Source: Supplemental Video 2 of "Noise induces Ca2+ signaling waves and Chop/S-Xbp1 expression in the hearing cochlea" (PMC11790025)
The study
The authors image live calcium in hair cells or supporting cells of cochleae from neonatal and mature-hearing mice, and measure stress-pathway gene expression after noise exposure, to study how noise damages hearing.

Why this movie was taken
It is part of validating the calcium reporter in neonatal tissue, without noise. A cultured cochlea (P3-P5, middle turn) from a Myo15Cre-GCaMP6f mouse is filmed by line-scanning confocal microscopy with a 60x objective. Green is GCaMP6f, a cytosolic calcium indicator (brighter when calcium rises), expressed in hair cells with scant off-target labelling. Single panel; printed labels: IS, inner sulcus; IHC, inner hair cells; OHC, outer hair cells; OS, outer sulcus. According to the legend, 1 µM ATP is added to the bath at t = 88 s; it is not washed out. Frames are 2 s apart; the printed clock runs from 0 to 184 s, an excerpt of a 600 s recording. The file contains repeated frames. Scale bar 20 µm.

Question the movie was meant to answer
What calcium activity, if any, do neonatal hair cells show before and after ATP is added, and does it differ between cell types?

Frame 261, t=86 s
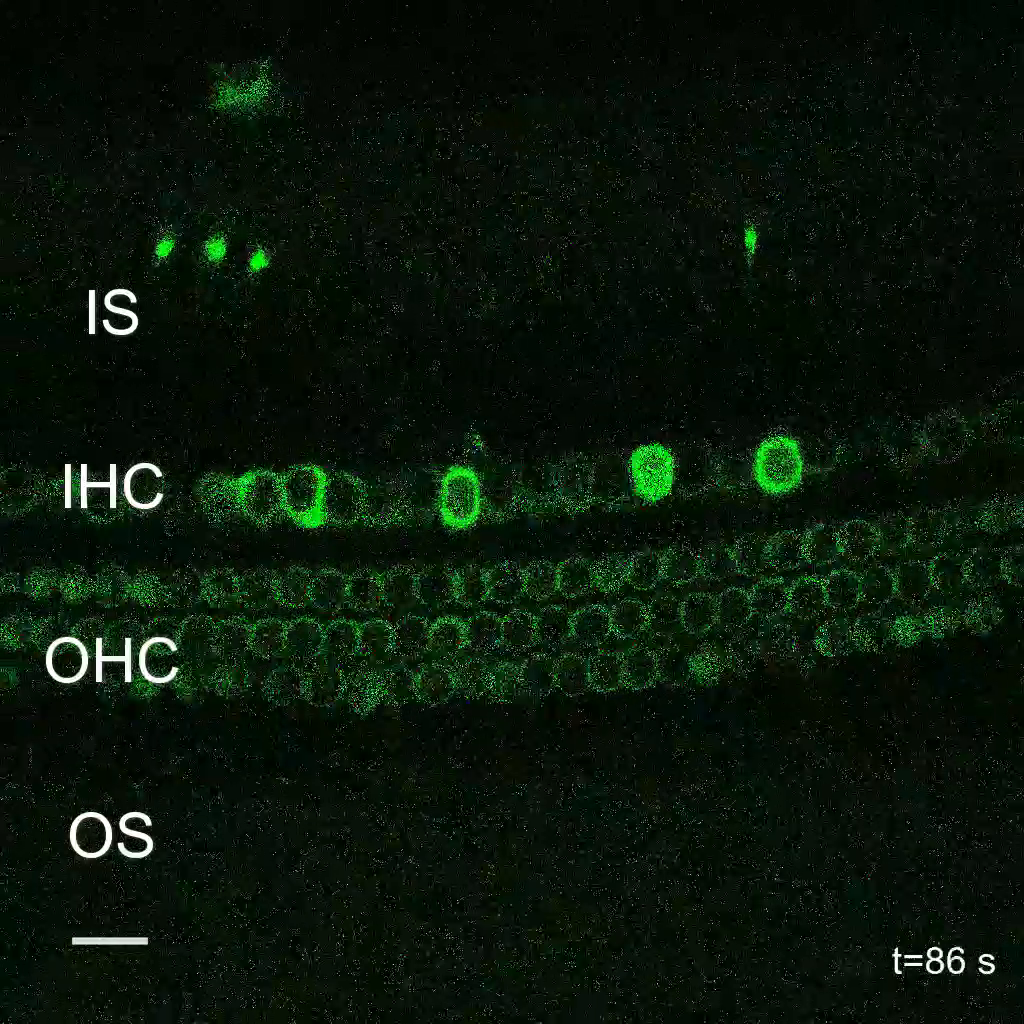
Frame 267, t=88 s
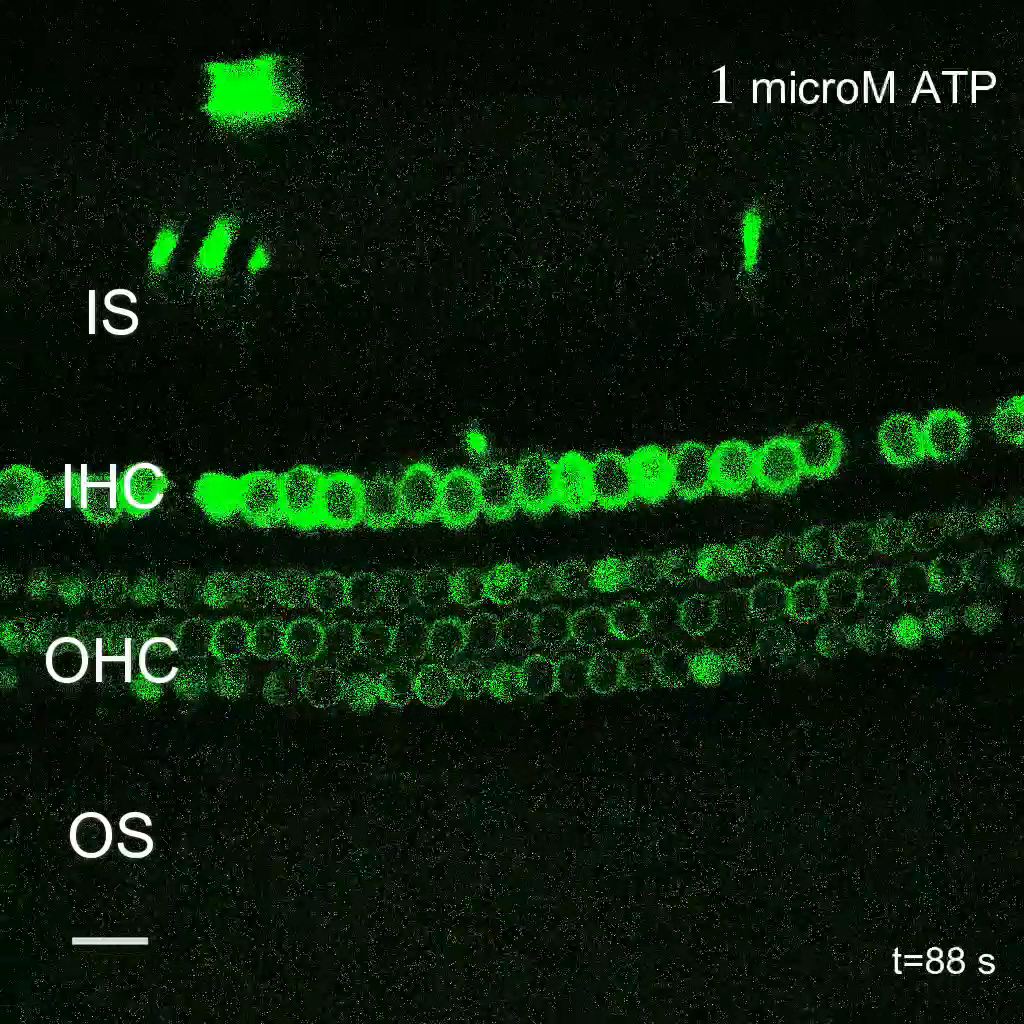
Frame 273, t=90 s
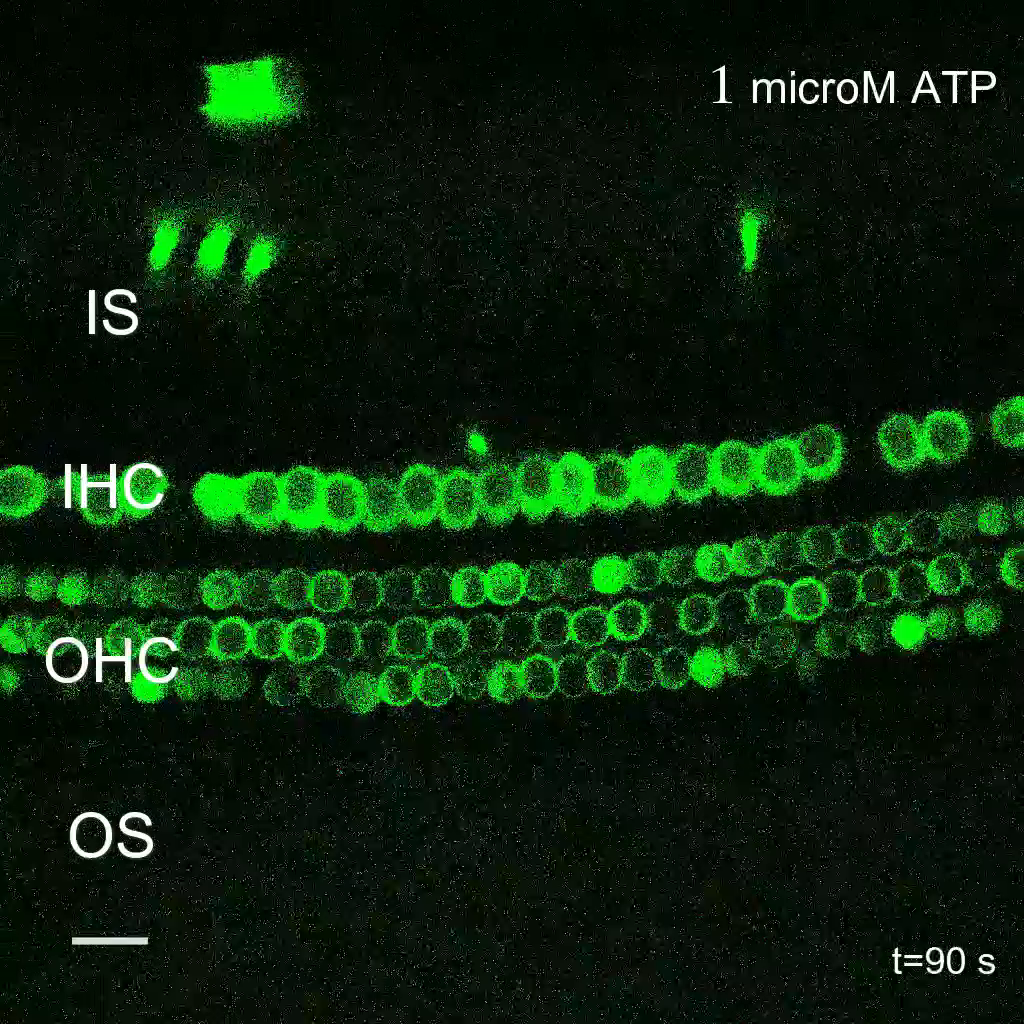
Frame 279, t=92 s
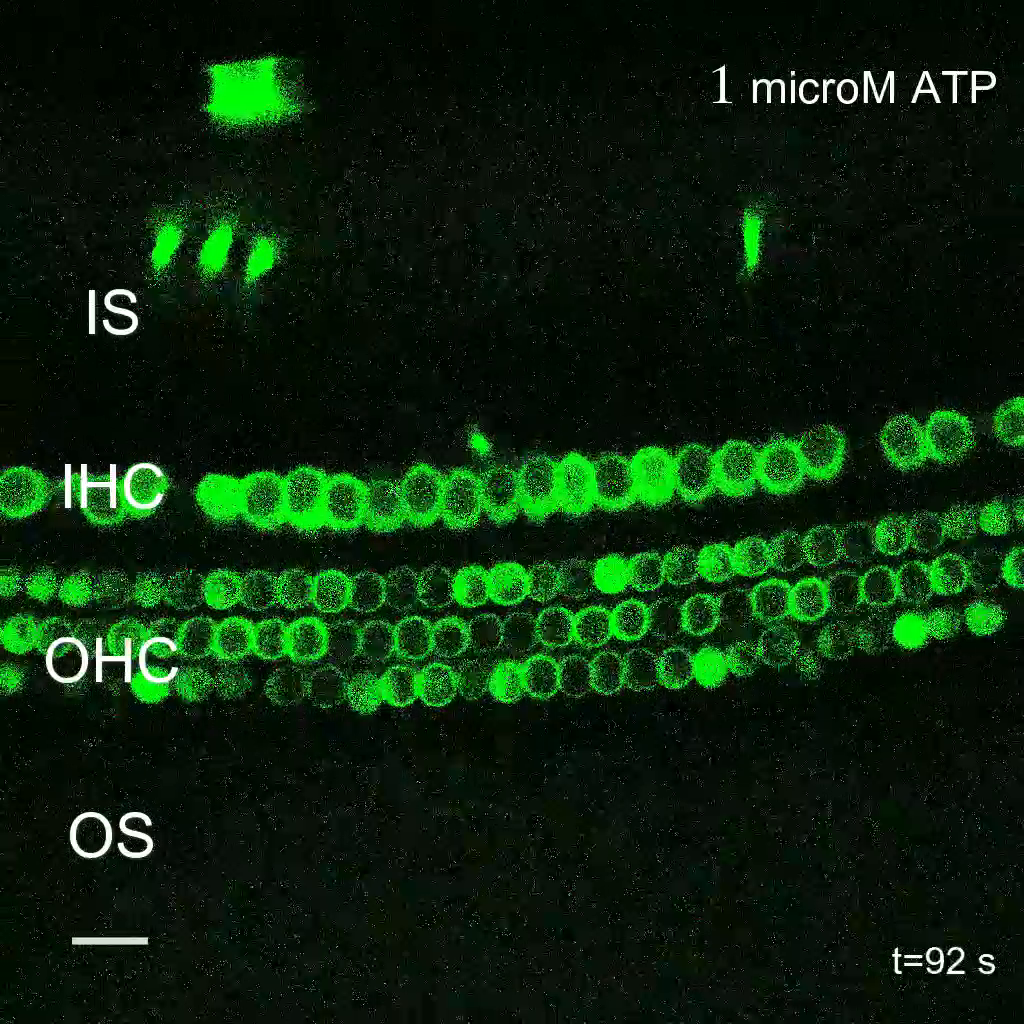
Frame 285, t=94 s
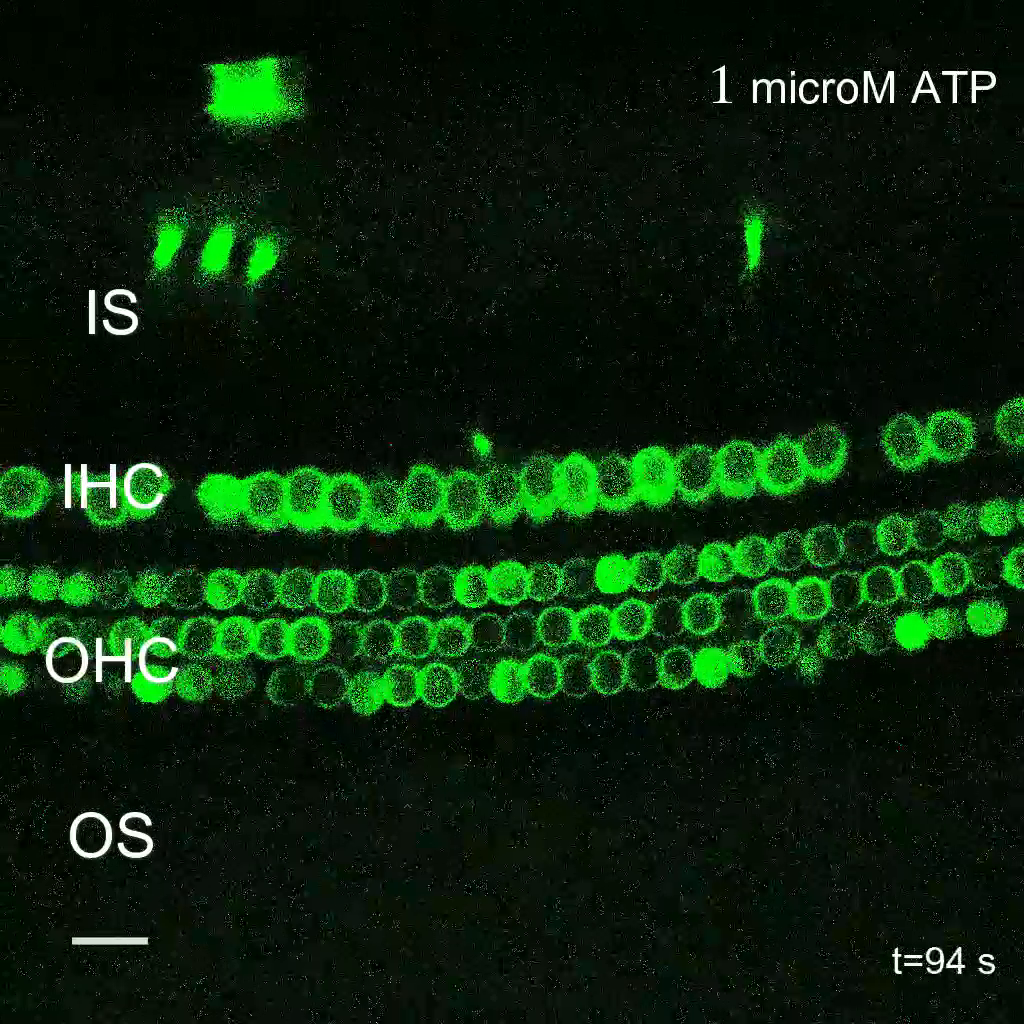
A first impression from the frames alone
The three IHCs that rise one frame before the stated ATP time are also the last three to recover. Seen: only these three IHCs are strongly raised at 86 s. After the whole row lights at 88 s, the same three are still raised when most neighbours have dimmed: the second to about 116-122 s, the wedge-bearing one to about 140 s, and the recurrent one to about 150-170 s. The notes treat the 86 s event and the late recovery separately. Inference: one ranking may govern both. If ATP was already arriving at 86 s, the most ATP-sensitive cells would cross threshold first, then stay above threshold longest as free ATP is diluted or hydrolysed. Intrinsic excitability is the main alternative, since all three also fired earlier. The left-end IHC does not fit a simple excitability ranking, because it was active before ATP yet recovered early. This link would also recast the 86 s event as the ATP front, not spontaneous firing.

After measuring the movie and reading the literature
First hair cells to react recover last
In one newborn mouse cochlea, the 3 of 18 measurable inner hair cells whose calcium jumped two seconds before the printed ATP time were also the last 3 to return near rest; the early jump is more likely tied to adding the drug than to chance firing, but why these cells lag is untested.

The tests that would settle the cause cannot be run here: there is one neonatal hair-cell movie, with 2 s frames, no arrival marker and no mock addition. What follows separates the seen pattern from its untested cause.

Pre-hearing inner hair cells fire calcium spikes on their own and when ATP reaches them. The reader noticed that three IHCs raised one frame before the printed ATP time are also the last to calm down. This is seen in 3 of 18 measurable IHCs. At 86 s they reach 48, 61 and 163 grey levels, each a record for that cell, while twelve quiet IHCs barely move. They return to 20% of peak at 125, 141 and 160 s, against 113 +/- 4 s for the other fifteen. The same three come last in 20 of 20 combinations of ROI and low threshold, but in 0 of 5 at half-peak. So the claim holds for the return to rest, and the second IHC is marginal.

The 86 s event more likely belongs to the drug addition than to chance firing (about 70%). No two of these cells were raised together in 40 earlier frames. The OHC rows dim and blur in that frame, and in 2 of 2 other ATP movies a larger disturbance precedes the label. But that disturbance lasts several frames there and one here, and neighbouring IHCs are known to co-fire. ATP and pipetting cannot be told apart.

A single ATP-sensitivity ranking is not established. The onset-recovery correlation, 0.70, falls to 0.48 (p 0.07) without the trio. Among the other cells, brighter peaks recovered earlier, not later. The two slowest cells hold plateaus and then drop, which suggests continued firing. Excitability fits the trio, but two other active cells neither rose early nor lagged. An off-target cell was flat at 86 s yet among the slowest to recover.

The paper reports the ATP transient and occasional spontaneous IHC transients. Figure 4A shows this field, with unremarked stragglers at 32 s, and omits the 86 s frame; Figure 7 shows adult hair cells unresponsive. The nearest opened paper, PMC6077211, reports synchronized IHC bursts to 1 uM ATP. Variable single-cell ATP responses are known elsewhere. What is left as new is the first-on, last-off match in three cells of one culture: a lead, not a rule.

The practical point is that the printed time alone does not make the 86 s event spontaneous.

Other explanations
1. INTRINSIC EXCITABILITY as common cause, 30-35%. For: the trio are 3 of the 4 IHCs with largest pre-ATP SD (22, 7.4, 6.3); plateaus look regenerative. Against: active cells x=218 (SD 14.8) and x=573 (3.9) neither rose at 86 s nor lagged; SD does not predict recovery overall (rho 0.26-0.33, p 0.19-0.29) or in the other 15 cells (about -0.1).
2. SPONTANEOUS EVENT at 86 s, 25-30%. For: all three cells fire before ATP; PMC6077211 reports synchronous bursts in neighbouring IHCs without a wave, so the x=262 and x=305 pair could co-fire. Against: 0 of 40 earlier frames had two of the three up together; all-time highs in all three; whole row up next frame.
3. PIPETTING rather than ATP at 86 s, about 30% (part of the best explanation). For: dimming and blur in that frame. Not separable here. In Videos 3 and 6 the disturbance lasts several frames, in this movie one frame, so the match is imperfect.
4. SLOW CALCIUM CLEARANCE in these cells, about 20% for late recovery only; no test in this movie; would not explain the early rise.
5. ARTEFACT: about 5-10% for x=653 and x=305; about 25% for the lateness of x=262 (small margin, beside the wedge, in the pack at half-peak).

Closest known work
PMC6077211 (opened), nearest: P4/P5 mouse IHCs; 1 uM ATP for 5-10 s evokes IHC bursts highly synchronized between neighbours, 0.99 s before supporting cells; IHCs also co-fire spontaneously. Same: age, dose, IHC response. Different: fast superfusion; no per-cell onset-recovery link in the passages read. Left as new: only the first-on, last-off coincidence in 3 of 18 IHCs of one culture.
PMC8455828 (opened, passages): ATP puff latency and duration compared by cell type, not cell by cell among IHCs.
PMC5199124 (opened, passages): single-cell ATP responses vary in latency and decay with pre-existing cell state, in other cells; no first-on, last-off ranking in what I read.
PMC7015667 (opened, passages): P2RY1 and potassium set IHC excitability.
PMC6484507 (opened, passages): neonatal OHC ATP response needs CaV1.3.
PMC5242392 (opened): nothing on this point in what I read.

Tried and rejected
Bleed as the cause of the x=262 rise: larger on the far side. ROI choice: trio unchanged in 20 of 20 low-threshold variants, but not at half-peak, 0 of 5. Shared small rise of quiet IHCs at 86 s: about 1 z, not decisive. A sweeping front: early cells are at both x=262-305 and x=653 with silent cells between. Peak as predictor: none, or opposite sign. Pre-ATP activity as predictor: fails for 218 and 573. Off-target sulcus cells as early sensors: flat. Video 6 off-target cells: first on at 106 s and second at 110 s both fell at about 150-162 s, so the first was not clearly last (2 cells, adult). A check returned no output and was rerun as a check.

